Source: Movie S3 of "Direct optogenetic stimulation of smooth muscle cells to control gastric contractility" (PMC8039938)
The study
The authors use transgenic mice expressing the blue-light-gated cation channel ChR2 (H134R), fused to eYFP, in stomach smooth muscle cells, and examine how the stomach muscle responds to light.

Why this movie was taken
It illustrates the image processing used for calcium imaging. An antral smooth muscle strip from a ChR2 mouse was loaded with the calcium dye X-Rhod-1 and kept in gassed Krebs solution at 37 °C. It was filmed at 50 frames per second; the analysed recordings cover the 15 s after a 50 ms blue light pulse. This is a close-up before the gap junction blocker carbenoxolone (pre-CBX), in greyscale, with individual camera pixels visible. Left: original video. Right: the same region after numerical motion stabilization, a computation that warps each frame towards the tissue configuration in the first frame. Bright red dot: tracked position of one tissue segment; dark red dot: its original position. No clock or scale bar is printed; which part of the recording is shown and the playback speed are not stated.

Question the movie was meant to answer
How does the position of one tissue segment behave over time in the original and in the processed video?

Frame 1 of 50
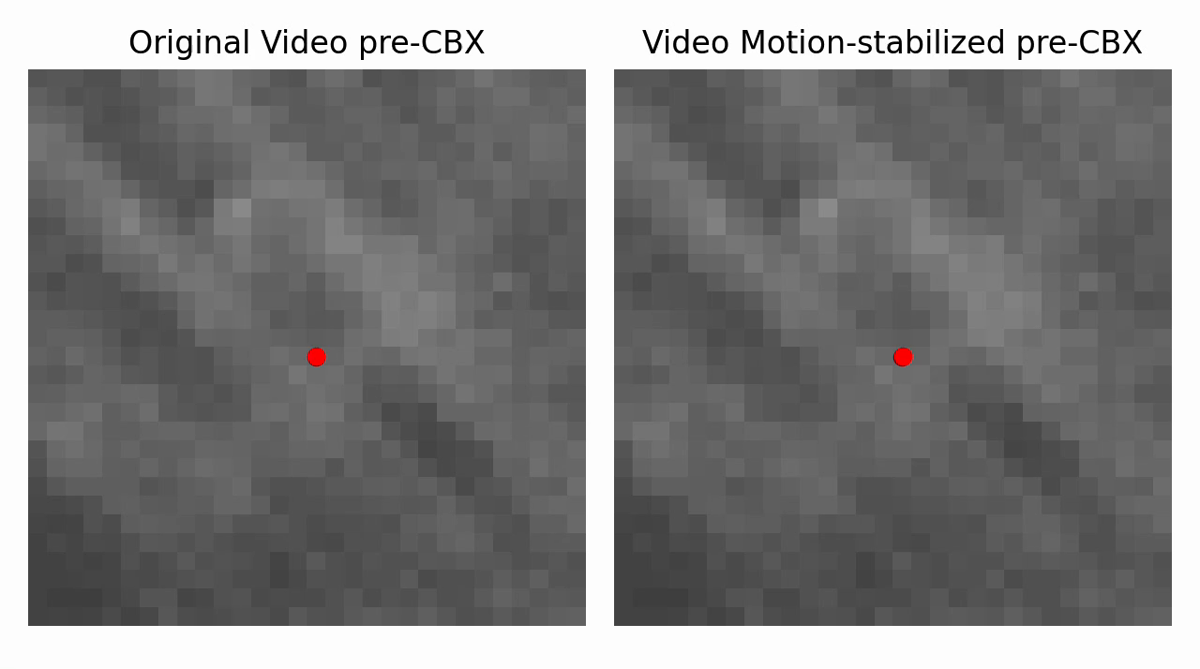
The tissue is a strip of antral wall whose smooth muscle cells carry ChR2. From other work, pacemaker interstitial cells of Cajal normally send slow waves into this muscle, and gap junctions pass the depolarization from cell to cell. L-type calcium channels then open, and calcium-calmodulin activates myosin light chain kinase so that the cells shorten. Blue light can start the same chain directly, because ChR2 lets cations in and depolarizes the membrane. X-Rhod-1 reports the resulting calcium, but contraction also drags bright and dark tissue across fixed pixels and can mimic a calcium change. The experiment therefore asks whether one segment can be followed, and its motion removed, before coupling is blocked with carbenoxolone.

At this starting point the segment lies at its reference position: the tracked marker covers the original-position marker in the raw view and almost completely in the stabilized one. The oblique, roughly parallel bands are probably muscle bundles with dimmer gaps between them, and the segment sits between two brighter bands. Their uneven X-Rhod-1 brightness could reflect dye loading or tissue thickness as much as calcium. Zero displacement here defines the reference configuration; it does not show that the muscle is relaxed, nor whether the light pulse has already been given.

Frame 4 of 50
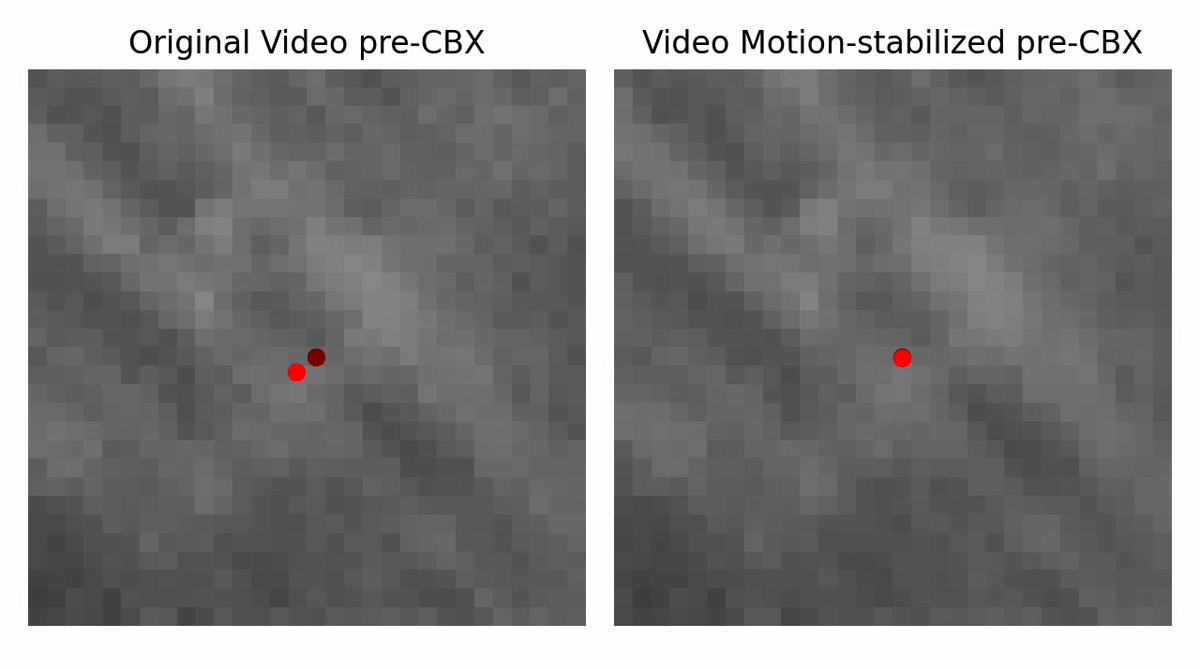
The muscle has begun to move, most likely because smooth muscle in or near this patch is starting to shorten. The tracked segment barely leaves its reference position at first, then moves by larger steps to a little over one camera pixel away. The neighbouring bands shift the same way, so the tissue is carried along together. This displacement runs mostly across the bands. If they are bundles, shortening along their own axis would not directly produce it; a differently oriented muscle layer or contraction beyond the field probably pulls the segment sideways. A spontaneous slow-wave contraction or a light-evoked one would fit equally well.

X-Rhod-1 has begun to brighten with the movement: averaged over the stabilized patch it is up by 1-2%, small but above the frame-to-frame noise. A calcium rise that starts contraction is the likeliest reading, although a change in thickness or focus could add to it. In the stabilized view the segment stays almost on its reference, so a pixel there keeps sampling nearly the same tissue, whereas in the raw view it now samples a neighbour.

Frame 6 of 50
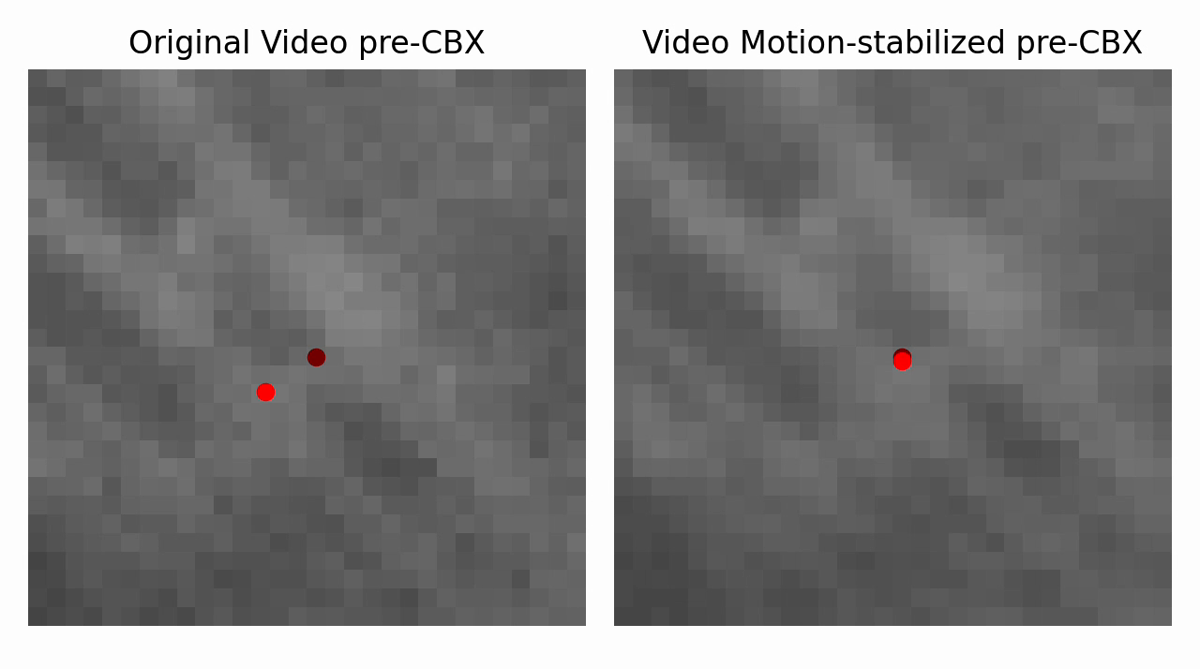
The muscle is being pulled harder, with no sign of slowing or relaxation. The tracked segment continues along nearly the same line across the bands by about one camera pixel per frame and is now a little over three pixels from its reference. Its steps have grown from about half a pixel to a full one since movement began, which fits building contractile force better than settling drift. The neighbouring bands travel with it and roughly keep their spacing, so this patch is mostly being carried, with little visible local shortening; the pull probably comes largely from muscle outside the field.

X-Rhod-1 is rising across the whole patch, now about 4% above its start in the stabilized view. In smooth muscle generally, calcium leads force because myosin must first be phosphorylated, but here brightening and movement began together, with no clear lead at this frame spacing. That fits a calcium rise driving the contraction, though thickness or focus changes could contribute. The brighter band has meanwhile moved up against the segment's old position, where a fixed spot in the raw view brightens by about 13%, most of it motion posing as calcium. Stabilization leaves only about a quarter-pixel of displacement.

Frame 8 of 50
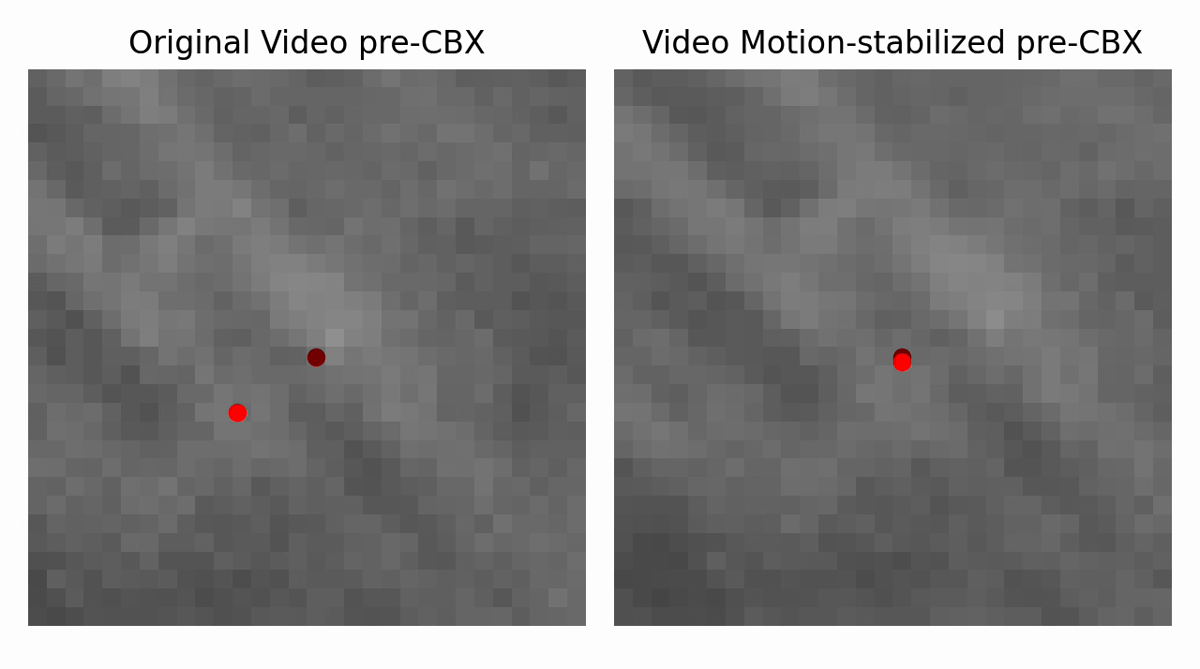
The antral muscle is still contracting or being pulled in the same direction, but the movement is no longer speeding up. The tracked segment goes from a little over three to about five camera pixels from its reference, in two steps of about one pixel or slightly less. A gradual start followed by a nearly steady pull fits smooth muscle whose cross-bridges are still shortening it against the strip's elastic load. The second step is a shade smaller, too little to call the start of a plateau, and there is no recoil that would show relaxation.

Both bright bands and the gap between them move by a similar amount, which again favours tissue being carried by a pull from beyond this patch over strong shortening within it. X-Rhod-1 keeps climbing throughout the patch, to about 6% above its start after stabilization, so calcium is probably still rising while force builds. The brighter band now borders the segment's old position in the raw view, where a fixed spot is about 20% brighter and so greatly overstates the change; stabilization leaves an offset of about 0.3 pixel.

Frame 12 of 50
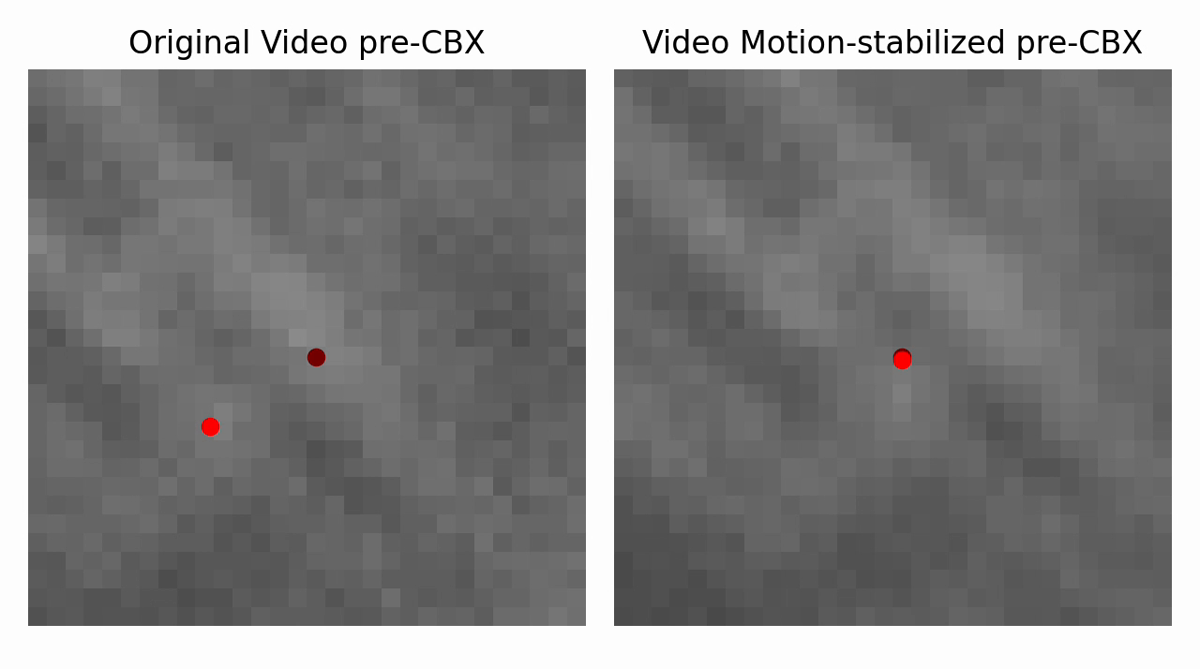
The contraction is running out of speed: the muscle still pulls this patch the same way, but it is probably nearing the point where cross-bridge force balances the strip's elastic load. The tracked segment moves from about five to just under seven camera pixels from its reference, with steps shrinking from roughly two-thirds of a pixel to about a fifth. The slightly smaller step noted earlier therefore looks like the beginning of this slowing. Speeding up, then braking, fits a contraction better than steady drift.

X-Rhod-1 is levelling off too, creeping from about 6% to 7% above its start in the stabilized patch. Because it has not fallen, the slowing is more likely a balance of force and load under still-raised calcium than an early loss of activation; brightness cannot exclude local myosin dephosphorylation. The bands slow with the segment and keep roughly their spacing, still favouring a pull from beyond the patch. In the raw view, the brighter band's edge now reaches the segment's old position, where a fixed spot shows about three times the tissue's own brightening; stabilization leaves a fifth to a third of a pixel of offset.

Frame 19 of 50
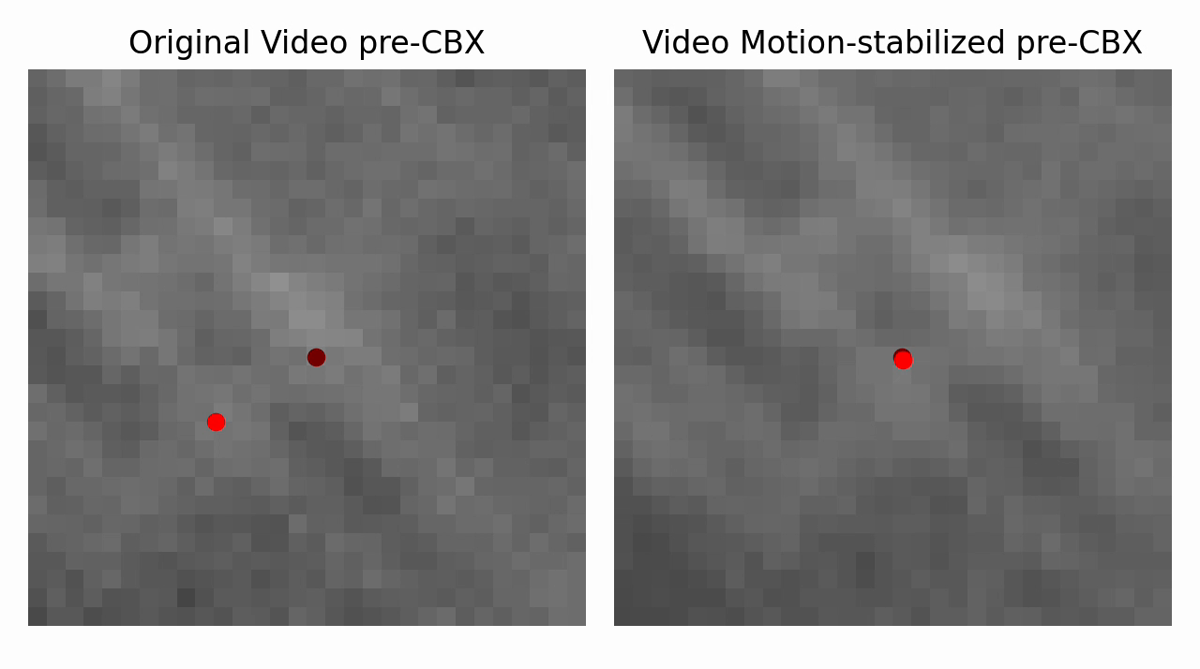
The contraction has peaked and the muscle has begun to let this patch go. The tracked segment creeps out to just over seven camera pixels from its reference, hovers there for a few frames, then turns back along the same line to a little under six and a half. The return is small, but it runs the same way over several frames and its latest steps are larger, so it is more than jitter. Retracing the path argues against simple one-way drift and fits early relaxation: myosin phosphatase probably now gains on the kinase, and stretched elastic tissue pulls the segment back. An opposing pull from muscle outside the field would look similar.

X-Rhod-1 reaches a plateau about 7.6% above its start and only slips, to about 7%, at the end of this stretch. The first fall therefore comes with the turn, or just after it, rather than clearly ahead, so calcium removal is probably starting but is not seen to lead relaxation. The bands return with the segment, still moving largely as one piece. Stabilization handles the reversal too, leaving at most about 0.3 pixel of offset.

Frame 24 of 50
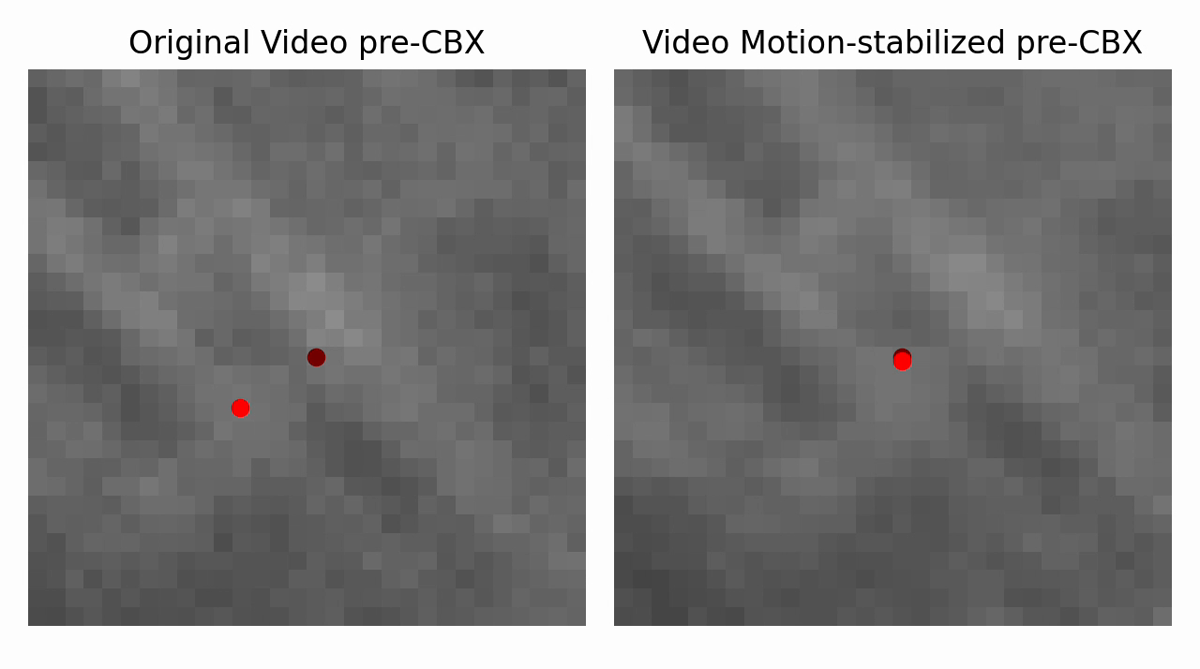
The muscle keeps relaxing, and the reversal seen earlier is now a sustained return. The tracked segment moves from a little under six and a half to just under five camera pixels from its reference, retracing its outward line. Its steps grow from about a fifth to nearly two-fifths of a pixel, against about one pixel at the fastest part of the pull. If frames are evenly spaced, release is so far much slower than contraction.

X-Rhod-1 now falls across the patch, from about 7% to 5% above its start after stabilization, in step with the returning tissue. Calcium removal is therefore probably under way, lowering kinase activity so that myosin is dephosphorylated, cross-bridges detach and elastic tissue recoils. Thinning or refocusing of the relaxing muscle could account for part of the fall. The gradual quickening probably reflects falling cross-bridge resistance, though changing tension from outside the patch could contribute. The bands return together with little change in spacing, so this patch is still mainly being carried. In the raw view, the brighter band backing away from the segment's old position exaggerates calcium recovery; stabilization leaves only about a quarter of a pixel of offset.

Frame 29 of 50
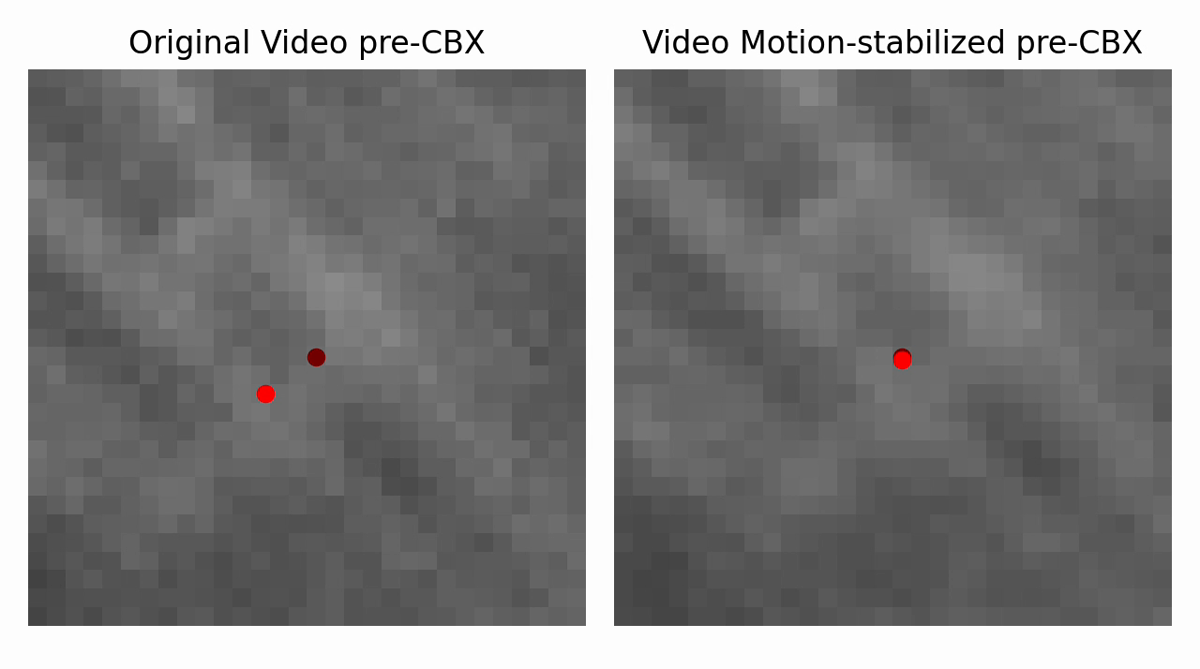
The muscle is still relaxing, but the release has stopped gaining speed. The tracked segment returns from just under five to about three and a third camera pixels from its reference, so a little over half of its peak displacement is now undone. Its steps, first nearly two-fifths of a pixel, settle at roughly a quarter to a third. The earlier quickening has therefore ended, although the slight slowing is close to tracking jitter. Recoil probably now has less stored elastic stretch to drive it, while cross-bridges that have not yet detached still resist. Continued slow loss of tension in muscle outside the patch would give a similar course.

X-Rhod-1 declines further, to about 4% above its start, so roughly half of its rise remains, much like the displacement. Calcium is thus probably not yet back at baseline and may still be sustaining some force. The bands travel back with the segment at much the same spacing, so this patch is still being carried rather than visibly lengthening. Stabilization leaves only about a fifth of a pixel of offset.

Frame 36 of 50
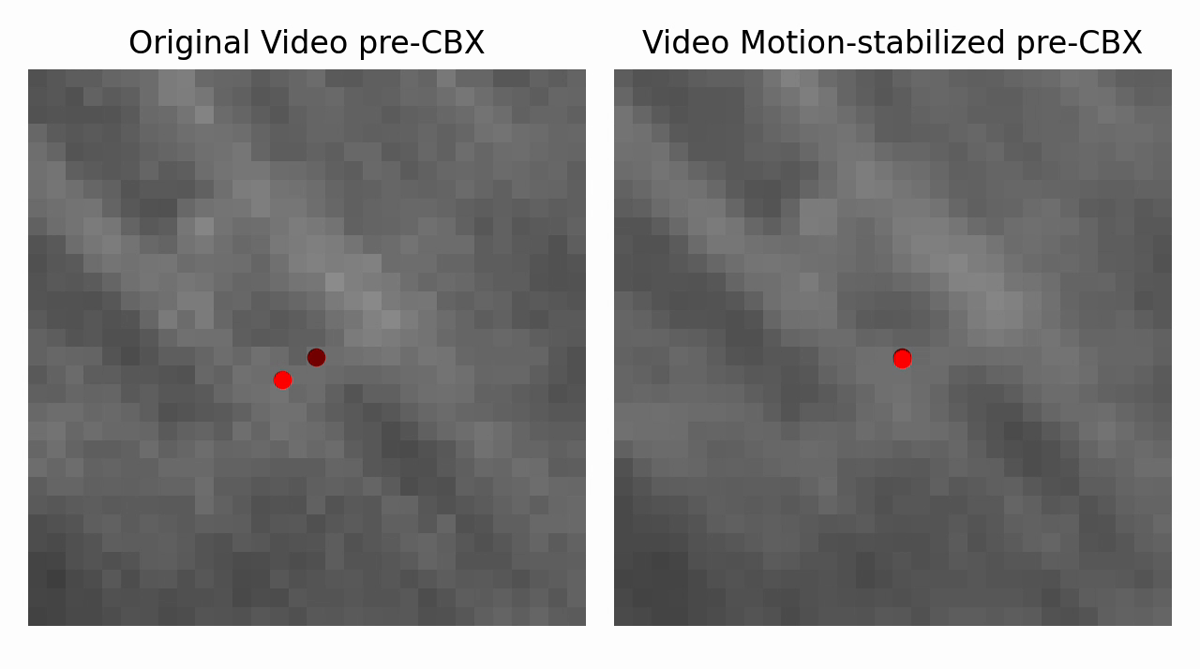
The muscle is still relaxing, but its release is clearly slowing, so the hint of deceleration noted earlier was real. The tracked segment returns along the same line from about three and a third to just over two camera pixels from its reference, leaving roughly two-thirds of its peak displacement undone. Its steps fall from about a quarter of a pixel to between a tenth and a fifth, unevenly but below the earlier pace.

X-Rhod-1 drops over the same frames from about 4% to 2% above its start, leaving close to a third of its rise, the same fraction as the displacement. Slowing calcium removal could therefore set the pace of the return by controlling how fast cross-bridges detach. Viscoelastic recoil, with less stored stretch working against tissue viscosity, would also slow in this way, and both probably act. Residual tone could leave the segment short of its reference, and these frames cannot yet say. The bands move back with it at similar spacing. The stabilized offset shrinks to about a tenth of a pixel; falling alongside the raw displacement, it looks like slightly incomplete motion correction rather than separate tissue movement.

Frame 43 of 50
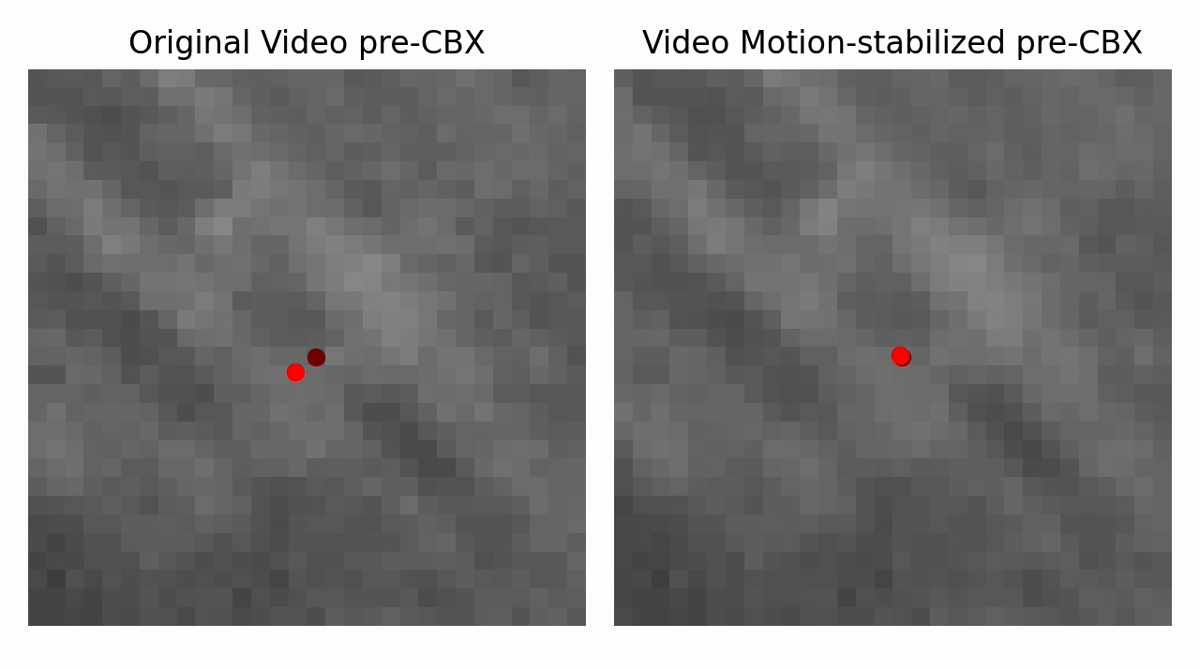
The muscle is in the slow tail of its relaxation, and the patch is settling back toward where it started. The tracked segment returns along its outward line from just over two to about 1.4 camera pixels from its reference, so roughly four-fifths of its peak displacement is now undone. Its steps average about a tenth of a pixel, down from about a sixth over the preceding stretch. Speed has fallen roughly in proportion to the distance left, as expected for viscoelastic recoil toward a resting position near the reference. This makes large residual tone less likely, though slowly detaching cross-bridges could give a similar tail.

X-Rhod-1 eases from about 2% to 1.4% above its start and then levels, so calcium is probably close to its resting level while the tissue still creeps back. That gives passive recoil or late cross-bridge detachment a larger part in this tail. The bands return with the segment at similar spacing. The stabilized offset has vanished and reappeared slightly on another side, so at about a tenth of a pixel it is now probably tracking jitter rather than the under-correction suggested earlier.

